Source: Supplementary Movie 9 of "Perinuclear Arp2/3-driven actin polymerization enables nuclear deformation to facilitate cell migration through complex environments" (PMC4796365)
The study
The authors film immature mouse bone-marrow-derived dendritic cells moving by themselves through microfabricated channels (about 7 µm wide) with narrow constrictions, and test which parts of the cytoskeleton matter for getting the nucleus through.

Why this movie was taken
It compares control cells (DMSO, the drug solvent) with cells given a low dose (50 nM) of latrunculin A, which depolymerizes actin filaments. LifeAct-GFP (green) reports F-actin; Hoechst (shown red) reports DNA, so the nucleus. Constrictions are 15 µm long and 2 x 3.5 µm in cross-section; their walls are not marked in the frame seen. The file opens with a text card; the caption suggests DMSO first, then latrunculin A (the last frame is labelled 50 nM LatA). In that frame, separate channels are stacked in two columns of six, divided by white lines. Low-resolution imaging (20x, binning 2). Clock in hh:min, reading 00:44 at the end; it may restart between sections. Frame interval not stated. Scale bar 30 µm.

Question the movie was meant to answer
In control and latrunculin A-treated cells, how is F-actin distributed over time relative to the nucleus at a constriction, and what does each cell do there?

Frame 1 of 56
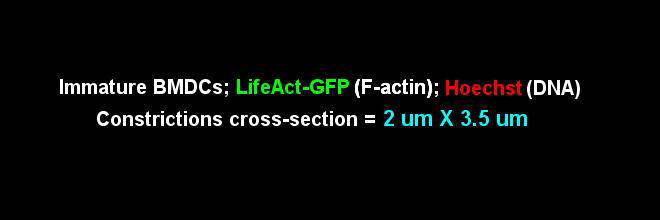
Immature dendritic cells patrol peripheral tissue for antigen, squeezing through gaps much narrower than their own bodies, and here mouse bone-marrow-derived cells crawl spontaneously along channels about 7 µm wide that narrow to 2 x 3.5 µm. Cytoplasm can flow into such a gap, but the nucleus, generally the largest and stiffest organelle, must deform to follow. In confined leukocytes, actin polymerization pushes the front and myosin II contracts the cortex, often at the rear, so force on the nucleus could come from contraction behind it, pulling from the front, or an actin network assembled against the nucleus itself. Where F-actin gathers as the nucleus enters should help separate these possibilities, which LifeAct-GFP and Hoechst can report together.

Latrunculin A sequesters actin monomers, so networks that turn over quickly cannot be replenished. At 50 nM it probably weakens dynamic actin without abolishing it, which would test whether passage through a constriction is more sensitive than movement in the wider channel.

No cell is in view yet: this frame is only a title card naming the cells, the two reporters and the constriction size. It therefore gives no evidence on actin distribution, nuclear shape or migration, and the DMSO cells, expected first, must supply the baseline.

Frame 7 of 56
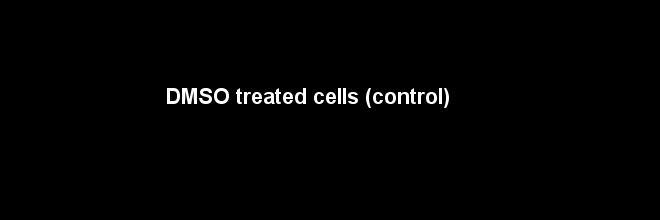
The DMSO-treated dendritic cells come first, as expected, but none is in view yet: a second title card has replaced the first, so this interval says nothing about actin or nuclear behaviour. DMSO carries the drug and, at the low dilutions normally used, should leave actin turnover essentially intact, so these cells should show how an unperturbed immature dendritic cell handles a 2 x 3.5 µm gap.

The control matters because immature dendritic cells are known from other work to move unevenly, alternating fast runs with slow phases. Some untreated cells may therefore pause or turn back at a constriction on their own, and only stalling beyond that baseline could be put down to latrunculin A. The useful readings will be where LifeAct-GFP concentrates as the nucleus enters, and whether that enrichment fades once the nucleus is through.

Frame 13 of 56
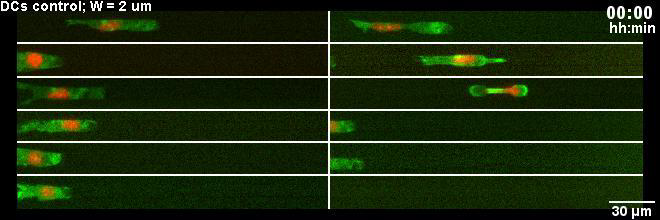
At the clock's 00:00, the DMSO cells supply the first baseline. Most lie elongated in the wider channel, each nucleus bordered by patchy LifeAct-GFP along the cell body, with no shared enrichment against it.

In the right column, one cell is pinched into a dumbbell whose neck, about 14 µm long, fits the 15 µm constriction. F-actin is concentrated in that neck, while the nucleus fills one lobe and tapers toward the gap. Actin assembled beside the nucleus could squeeze it, but the ordinary cortex of opposite walls, crowded together in a narrow neck, could also raise the signal. A single time point cannot say whether this nucleus is entering or leaving.

The cell above it extends a thin process at the same position along the channel, probably through a gap, with its nucleus still in the wide part and LifeAct signal overlapping it. This suggests that cytoplasm can go in ahead of the nucleus. Direction and speed are not yet known.

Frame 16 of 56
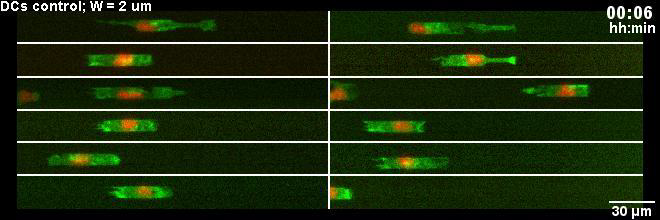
All the DMSO cells travel the same way, which settles the open question: the dumbbell-shaped cell was leaving its constriction. Within 2 minutes its nucleus widened again beyond the gap, trailing a thin tail, and by 00:06 it had run clear. Its F-actin signal in the neck was strongest while the nucleus was still tapered there and had more than halved by 00:02, although cytoplasm still filled the gap. That weakens simple crowding and fits actin that gathers transiently around a squeezed nucleus, though this is one cell.

The cell above it shows the opposite phase. Its front extended through the gap by 00:02 and then retracted slightly, while its nucleus stayed at the entrance, with LifeAct overlapping its leading side. Three others have likewise sent a thin front ahead, nuclei behind. Cytoplasm thus enters readily and the nucleus is probably the limiting step. In the wide channel, nuclei advance at roughly 3-13 µm/min, so the 4-minute hold is a real delay.

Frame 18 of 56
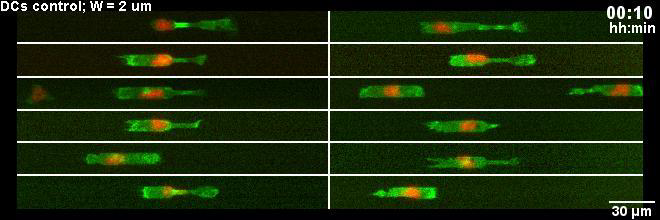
Entry of the front and entry of the nucleus now look like separate steps: several more control cells have pushed protrusions into the gaps, yet no nucleus crossed in these 4 minutes. Nuclei still in the wide channel advance about 5-15 µm/min, while the nucleus delayed since the previous note is still held at 00:10, although that cell's front retracted slightly, then re-extended and widened beyond the gap.

F-actin gathers ahead of some waiting nuclei. In the uppermost left-column cell it brightened just in front of the nucleus at 00:08, then formed two parallel streaks in the neck, with almost no cell body left behind the nucleus. In the lowest left-column cell, LifeAct overlaps the nucleus's tip as it tapers into the gap. Other necks filled only by cytoplasm are dimmer, which further weakens simple crowding. The actin could squeeze or pull the nucleus, but its force cannot be read here, and contraction at the back remains possible.

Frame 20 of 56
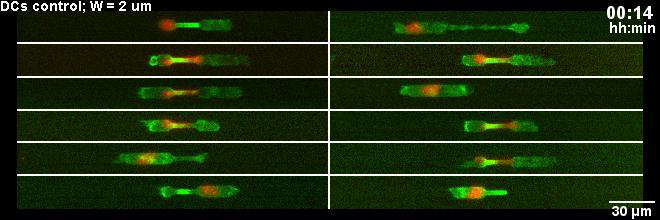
The control nuclei now cross, so the waiting phase gives way to rapid deformation: six enter the gaps within 4 minutes, and the lowest left-column nucleus finishes crossing and rewidens. LifeAct is brightest where these nuclei are narrowed, flanked in several by wider lobes still outside the gap. In the fifth right-column cell, F-actin concentrates near the entrance while the leading nuclear tip is dimmer. This fits actin assembling around the squeezed nucleus, probably compressing it, but the resolution cannot separate a surrounding shell from overlap.

Strong neck actin neither requires a nucleus in the gap nor guarantees entry. The top left-column nucleus stays round at the entrance while bright actin lengthens along the neck, and the lowest right-column cell has a bright neck with its nucleus still outside. Crowding therefore remains possible.

Not all cells keep one direction, as I had said: the top right-column nucleus backs away about 18 µm, leaving a thin tether to its front. Untreated cells can thus stall or retreat.

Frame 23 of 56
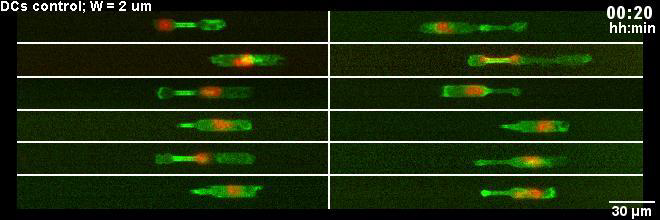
Once a control nucleus enters the gap, it usually clears quickly: five of the six that were in the gaps at 00:14 are through or emerging by 00:18. The fifth left-column and lowest right-column nuclei go from the entrance to rewidened beyond the gap between 00:16 and 00:20. Entry does not guarantee quick passage: the second right-column nucleus stays straddled for the full 6 minutes in a bright neck, though its front runs about 30 µm ahead between 00:18 and 00:20.

In the fifth left-column cell, the neck is dim with only cytoplasm in it, brightens as the nucleus enters and stays bright behind it afterwards, which argues against simple crowding. Several other necks also remain bright after nuclear exit, so my earlier link between actin loss and nuclear exit does not hold generally. The remaining actin could be slow to disassemble, or a cortex contracting behind the nucleus.

The top left-column nucleus still waits despite bright actin ahead, while the retreated cell withdraws its long tether and tries again.

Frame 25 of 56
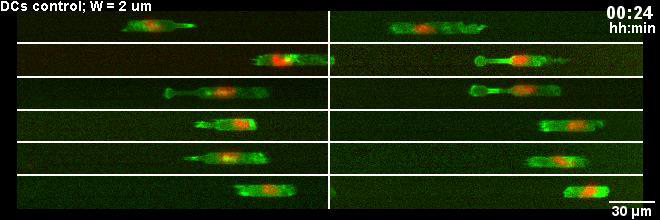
The control cells now reach opposite outcomes: both remaining right-column nuclei cross, while both cells stalled at the top give up. The third right-column nucleus goes from entrance to rewidened in 4 minutes. Its neck is dim before entry, bright around the narrowed nucleus at 00:22, and still partly bright behind it at 00:24, while F-actin outlines the rear lobe. Actin squeezing the nucleus and contraction from the rear both remain possible.

The straddled nucleus finally clears as its long front shortens about 18 µm, so it exits without further front advance, though an anchored, contracting front could still pull.

Backing away, the top left-column cell loses its bright neck and withdraws its front, whose shrinking end is rimmed with F-actin at 00:22, so neck actin alone does not commit a cell to crossing. The third left-column neck dims minutes after nuclear exit while cytoplasm still spans it, consistent with delayed actin disassembly.

Freed of its tail, the lowest right-column cell jumps about 30 µm in 2 minutes, then slows; the trapped rear was probably holding it back.

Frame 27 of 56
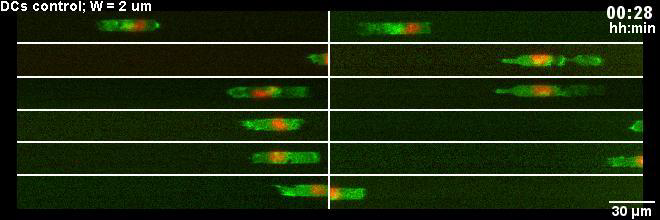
With no control nucleus in a gap now, the last step of passage is releasing the rear. In the second and third right-column cells, a rear bulb stays caught behind the constriction until 00:26; their nuclei advance only about 3 µm in 2 minutes, even as the third cell's front extends about 20 µm. By 00:28 both bulbs have been drawn into their gaps as thin tails and the nuclei have moved another 9-11 µm. This supports the trapped rear as a brake, though the fourth left-column nucleus advances steadily before its tail comes free.

The third right-column neck keeps two parallel LifeAct streaks for minutes after its nucleus has passed, consistent with persistent cortical actin along the walls, possibly contracting to draw the rear through. Contraction itself is not visible.

Both top cells have reversed: their former fronts retract, and actin patches lie mainly on the new leading side of the nucleus. Failing to cross is thus followed by repolarization, with motility intact.

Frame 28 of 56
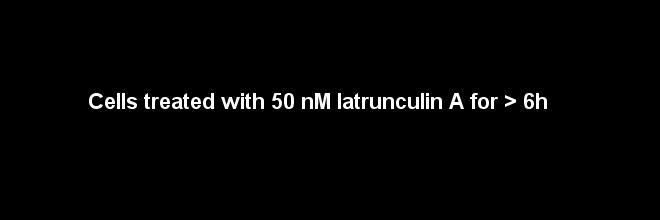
The control series has ended and a title card introduces the treated cells, so this interval shows nothing about their actin, nuclei or movement. It does add that latrunculin A has been present for more than 6 hours. These cells should therefore show a sustained lower supply of actin monomers rather than an acute collapse, and slower adaptation, including changes in actin-dependent gene expression, could contribute.

The baseline to beat is clear: eleven of the thirteen control cells that reached a gap passed, counting both cells in the third right channel, and two turned back. Every nucleus that visibly entered a gap went through, most within about 6 minutes. If rapidly renewed neck actin helps deform the nucleus, treated cells should lose that enrichment and hold their nuclei at the entrance while still moving in the wide channel. Equal slowing in both places would suggest a general motility defect. Because latrunculin can also weaken cortical contraction, stalling alone would not separate squeezing from rear pushing.

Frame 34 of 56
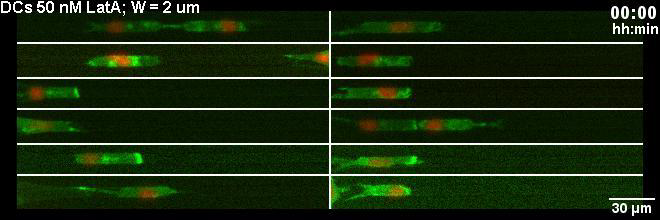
The latrunculin-treated dendritic cells enter view still spread along the channel, so more than 6 hours at 50 nM has not collapsed their actin. Several keep a sharp LifeAct band across one blunt end, strongest in the fifth left-column cell, probably the front; this fits a drug dose that lowers monomer supply but still lets some networks persist.

No nucleus is narrowed in a gap yet, so actin enrichment around a squeezed nucleus cannot be tested. The walls are unmarked, but two thin processes fall at the same distance along the channel and probably mark the constriction. In the top left channel, a dim neck about 14 µm long lies between two bodies, each with a nucleus, though two cells touching would look similar. In the fourth right channel, the leading cell sends a slender tip ahead of its rounded nucleus. Cytoplasm thus probably still enters; whether nuclei follow, and how fast these cells crawl, needs later time points.

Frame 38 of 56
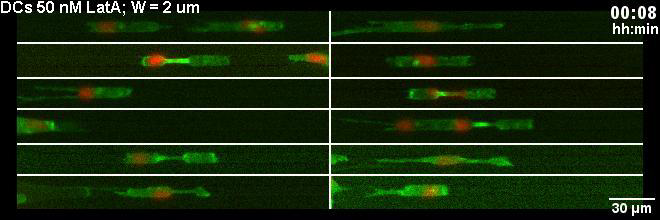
The latrunculin-treated cells remain motile and push cytoplasm into the gaps, so this low dose largely spares front extension. It does slow crawling: nuclei still in the wide channel average about 4 µm/min per cell, with single steps from about 1 to 8, roughly half the control pace. Several cells also trail thin tails reaching 40-60 µm behind the nucleus, longer than most controls, so rear retraction is probably weakened too.

Contrary to my prediction, the neck enrichment is not lost. In the second left-column cell, LifeAct brightens next to the nucleus at 00:04 and then fills the neck, yet only a thin nuclear tip follows it in and the bulk stays at the entrance through 00:08. A similar bright neck forms ahead of the leading fourth right-column nucleus, while the fifth left-column neck, far ahead of its nucleus, stays dim. Filaments may therefore accumulate but renew too slowly to deform the nucleus, though control nuclei also waited this long.

Blockage is not universal: the third right-column nucleus reaches the entrance by 00:04 and spans the gap by 00:08, with F-actin strongest toward its rear. The top left bodies have separated, confirming two cells.

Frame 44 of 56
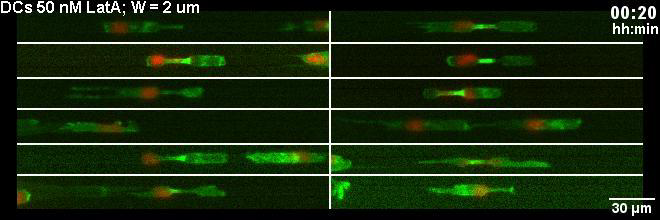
Getting the whole nucleus into the gap is now the main hold-up under latrunculin, while fronts keep extending. The sixth left-column nucleus stays at the entrance for all 12 minutes; the fifth left and top two right-column nuclei also wait, the topmost one pushing a short tip in at 00:14 and largely withdrawing it. The second left-column nucleus sends a thin tip about 10 µm into its gap, but its bulk stays outside throughout. None of these five cells turns back, although the two control cells that stalled did.

F-actin brightens in several of these necks. In the second and fifth left-column cells it becomes strongest toward the far end, yet only the second has a nuclear tip behind it. Actin accumulation is therefore insufficient to bring the nucleus in; the drug may slow filament renewal or weaken contraction, which LifeAct intensity cannot distinguish.

Passage remains possible. The leading fourth right-column nucleus enters by 00:14 and is clear by 00:18, about as fast as controls, its bright neck fading as it enters. The fifth right-column nucleus now stretches across its gap with bright actin. The third has most of its mass beyond its gap by 00:12, but stays straddled in a bright neck for 8 more minutes while its front stops advancing.

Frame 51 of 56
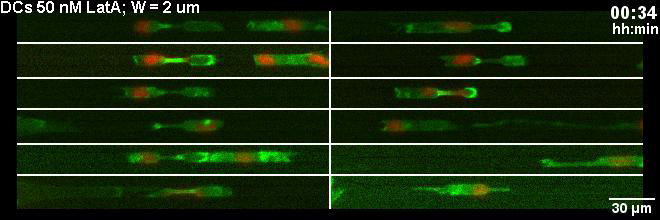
Treated nuclei now enter gaps without completing the crossing, so insertion and passage separate. Between 00:22 and 00:30 the third and fifth left-column nuclei stretch along most of their gaps and the sixth right-column nucleus pushes in a shorter tip, yet all three are out again by 00:32. The third right-column nucleus, straddled since 00:08, is drawn back by 00:34 into a dumbbell, with an F-actin crescent at the shrinking far end, perhaps a contractile new rear. No control nucleus that entered backed out.

The top two right-column cells shorten their fronts, after 00:26 and 00:30, and their bright necks fade with the nuclei outside. The second left-column neck stays bright around a nuclear tip whose bulk still waits.

Passage remains possible. The fourth left-column nucleus crosses by 00:32, and the sixth stretches into its gap after more than 20 minutes of waiting. The fifth right-column nucleus, once clear, averages about 8 µm/min, so crawling can still reach control speed. The leading fourth right-column cell leaves a strand of at least 70 µm reaching back to its gap, a sign of slow rear retraction.

The fifth left-column nucleus enters just as an oncoming neighbour makes contact and withdraws while contact persists, so contact is not a simple trigger.

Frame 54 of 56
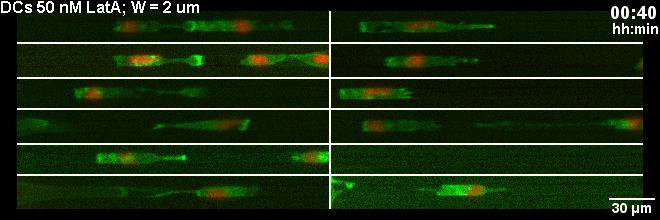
The treated cells that could not pass their nuclei now repolarize and leave: seven of the twelve have backed off, against two controls. The third left and second right nuclei withdraw about 30 µm in 6 minutes, and the third right-column nucleus, already deep in its gap, is pulled out by 00:36. Reverse crawling at roughly 5 µm/min, faster than the two reversing controls, shows that the failure is not simply a loss of motility.

As abandoned fronts shrink, F-actin brightens at their ends, as in the second and third right and fifth left cells. A stalled control showed a similar bright end, so this probably belongs to reversal rather than to the drug. It fits contraction of a new rear, although collapse could also concentrate existing cortex. The second left cell's neck finally dims by 00:40 as its nuclear tip withdraws.

The top left nucleus backs away as an oncoming neighbour touches its front. In the fifth left channel, however, the retreat continues after the neighbour leaves, so sustained contact is not required.

Passage still succeeds in the sixth left cell, whose nucleus rewidens by 00:36. The fourth left nucleus, past its gap, barely advances until 00:38, then moves about 14 µm by 00:40 with its tail still caught behind it.

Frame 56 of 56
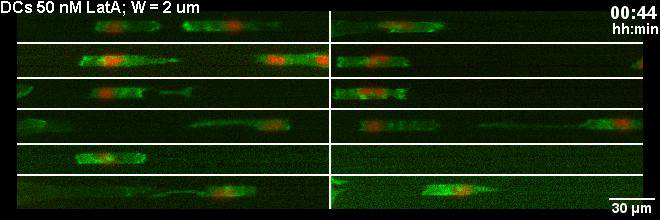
The retreating latrunculin-treated cells now recover compact, motile bodies, so failed nuclear passage has not stopped crawling. The second left and second right nuclei back away another 20-25 µm in 4 minutes, and the fifth left cell withdraws its front completely. Actin stays bright at the second left cell's shrinking end until 00:42, then dims as it tapers, consistent with a temporary contractile rear.

Reversal is not always final: the third left nucleus swings back about 14 µm toward its gap, leaving an apparently detached, nucleus-free front, though a barely detectable trace between them means a thin tether is possible.

The fourth left nucleus surges about 27 µm by 00:42 while its tail is still in the gap, so a trapped rear need not hold the nucleus back. The leading fourth right cell, which cleared its gap long before, drifts back toward it and still keeps a strand of about 70 µm reaching the gap, so rear retraction can fail even after the nucleus has passed.

Four treated cells passed, against eleven controls; the sixth right nucleus also draws back. Dynamic actin thus helps nuclear passage here, and crawling persists, though slowed; squeezing and contraction remain unseparated.

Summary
Immature dendritic cells send cytoplasm into a gap first, then deform the nucleus to follow, and finally free the rear. In controls (00:00-00:28), fronts entered readily while nuclei waited. Six nuclei entered between 00:10 and 00:14, and most nuclei cleared within about 6 minutes of entering. LifeAct was often brightest beside the narrowed nucleus, but also appeared ahead of waiting nuclei and lingered after exit. Eleven of thirteen cells that reached a gap passed; two reversed, and neither had put its nucleus in.

After more than 6 hours in 50 nM latrunculin A (00:00-00:44), cells still extended fronts and crawled, so actin was weakened rather than abolished, but wide-channel speed was about half that of controls (about 4 versus 8 µm/min) and several cells kept long, slowly retracted tails. Bright necks formed, yet nuclei waited, or entered and came back out. Four cells passed and eight withdrew, mostly after 00:24. All eleven control nuclei that entered a gap went through; of about ten treated nuclei that put at least a tip in, only four did. The drug therefore slows crawling and, more strikingly, makes nuclear insertion reversible. Probably renewable actin helps deform the nucleus, but weaker contraction could also explain the failure.

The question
Partly answered. Control F-actin concentrates in the neck, beside or just ahead of the narrowed nucleus (frames 13-25, especially 18 and 20), and sometimes persists behind it; most cells cross (frame 27). Treated cells, unexpectedly, also build bright necks (frames 38 and 44), but most nuclei wait or insert a tip and back out (frame 51), and F-actin then often marks the retracting former front (frames 51-56), as it did in a reversing control (frame 24). The difference in outcome is fairly clear in these channels; a consistent difference in actin localization is not. There are only about a dozen cells per condition, possibly selected, and filmed for different durations. Resolution cannot separate a perinuclear shell from overlapping cortex, and LifeAct intensity reports neither turnover nor force.

The paper's myosin IIA-GFP movie bears on the alternatives: in its two enlarged cells myosin is several-fold brighter in the rear lobe than in the neck around the narrowed nucleus. That makes myosin-driven squeezing in the neck less likely but leaves rear contraction open, and in mature dendritic cells myosin II activity does help passage through gaps narrower than 3 µm [PMC6474329].

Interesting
1. Bright neck actin can coexist with a stalled nucleus, as in the treated second left-column cell, where a nuclear tip sat about 10 µm inside the gap from about 00:10 until about 00:36 without the bulk following. Filament turnover or organization may matter more than amount. In dendritic cells under compressive load, an actin pool between front and nucleus pushes outward to open a path [PMC12307229]; in a rigid channel such a push could instead act on the nucleus. The observation is firm; the explanation is tentative. Photobleaching recovery in the neck, plus an Arp2/3 or formin inhibitor, would test it.

2. Cells that fail to pass nuclei often reverse, with F-actin brightening at the abandoned front (treated, 00:34-00:42; control, 00:22). A stalled nucleus might trigger repolarization and a contractile new rear. Reversal is clear, the trigger uncertain: controls reverse too, and in two treated channels a neighbour touched the cell. Myosin II imaging, and softening the nucleus by lamin A/C depletion, could test this.

3. Rears and fronts can be left behind under latrunculin. The leading fourth right-column cell kept a strand of about 70 µm reaching its gap for some 20 minutes after its nucleus cleared, and at 00:44 the third left-column cell appears separated from a nucleus-free front. Weak cortical contraction might explain both. The strand is clear; the separation is low confidence, as a faint tether may remain. Leading edges do break from trapped bodies in dendritic cells lacking DOCK8, which lose their central actin [PMC12307229]. A membrane dye at higher magnification would show whether the front is severed.

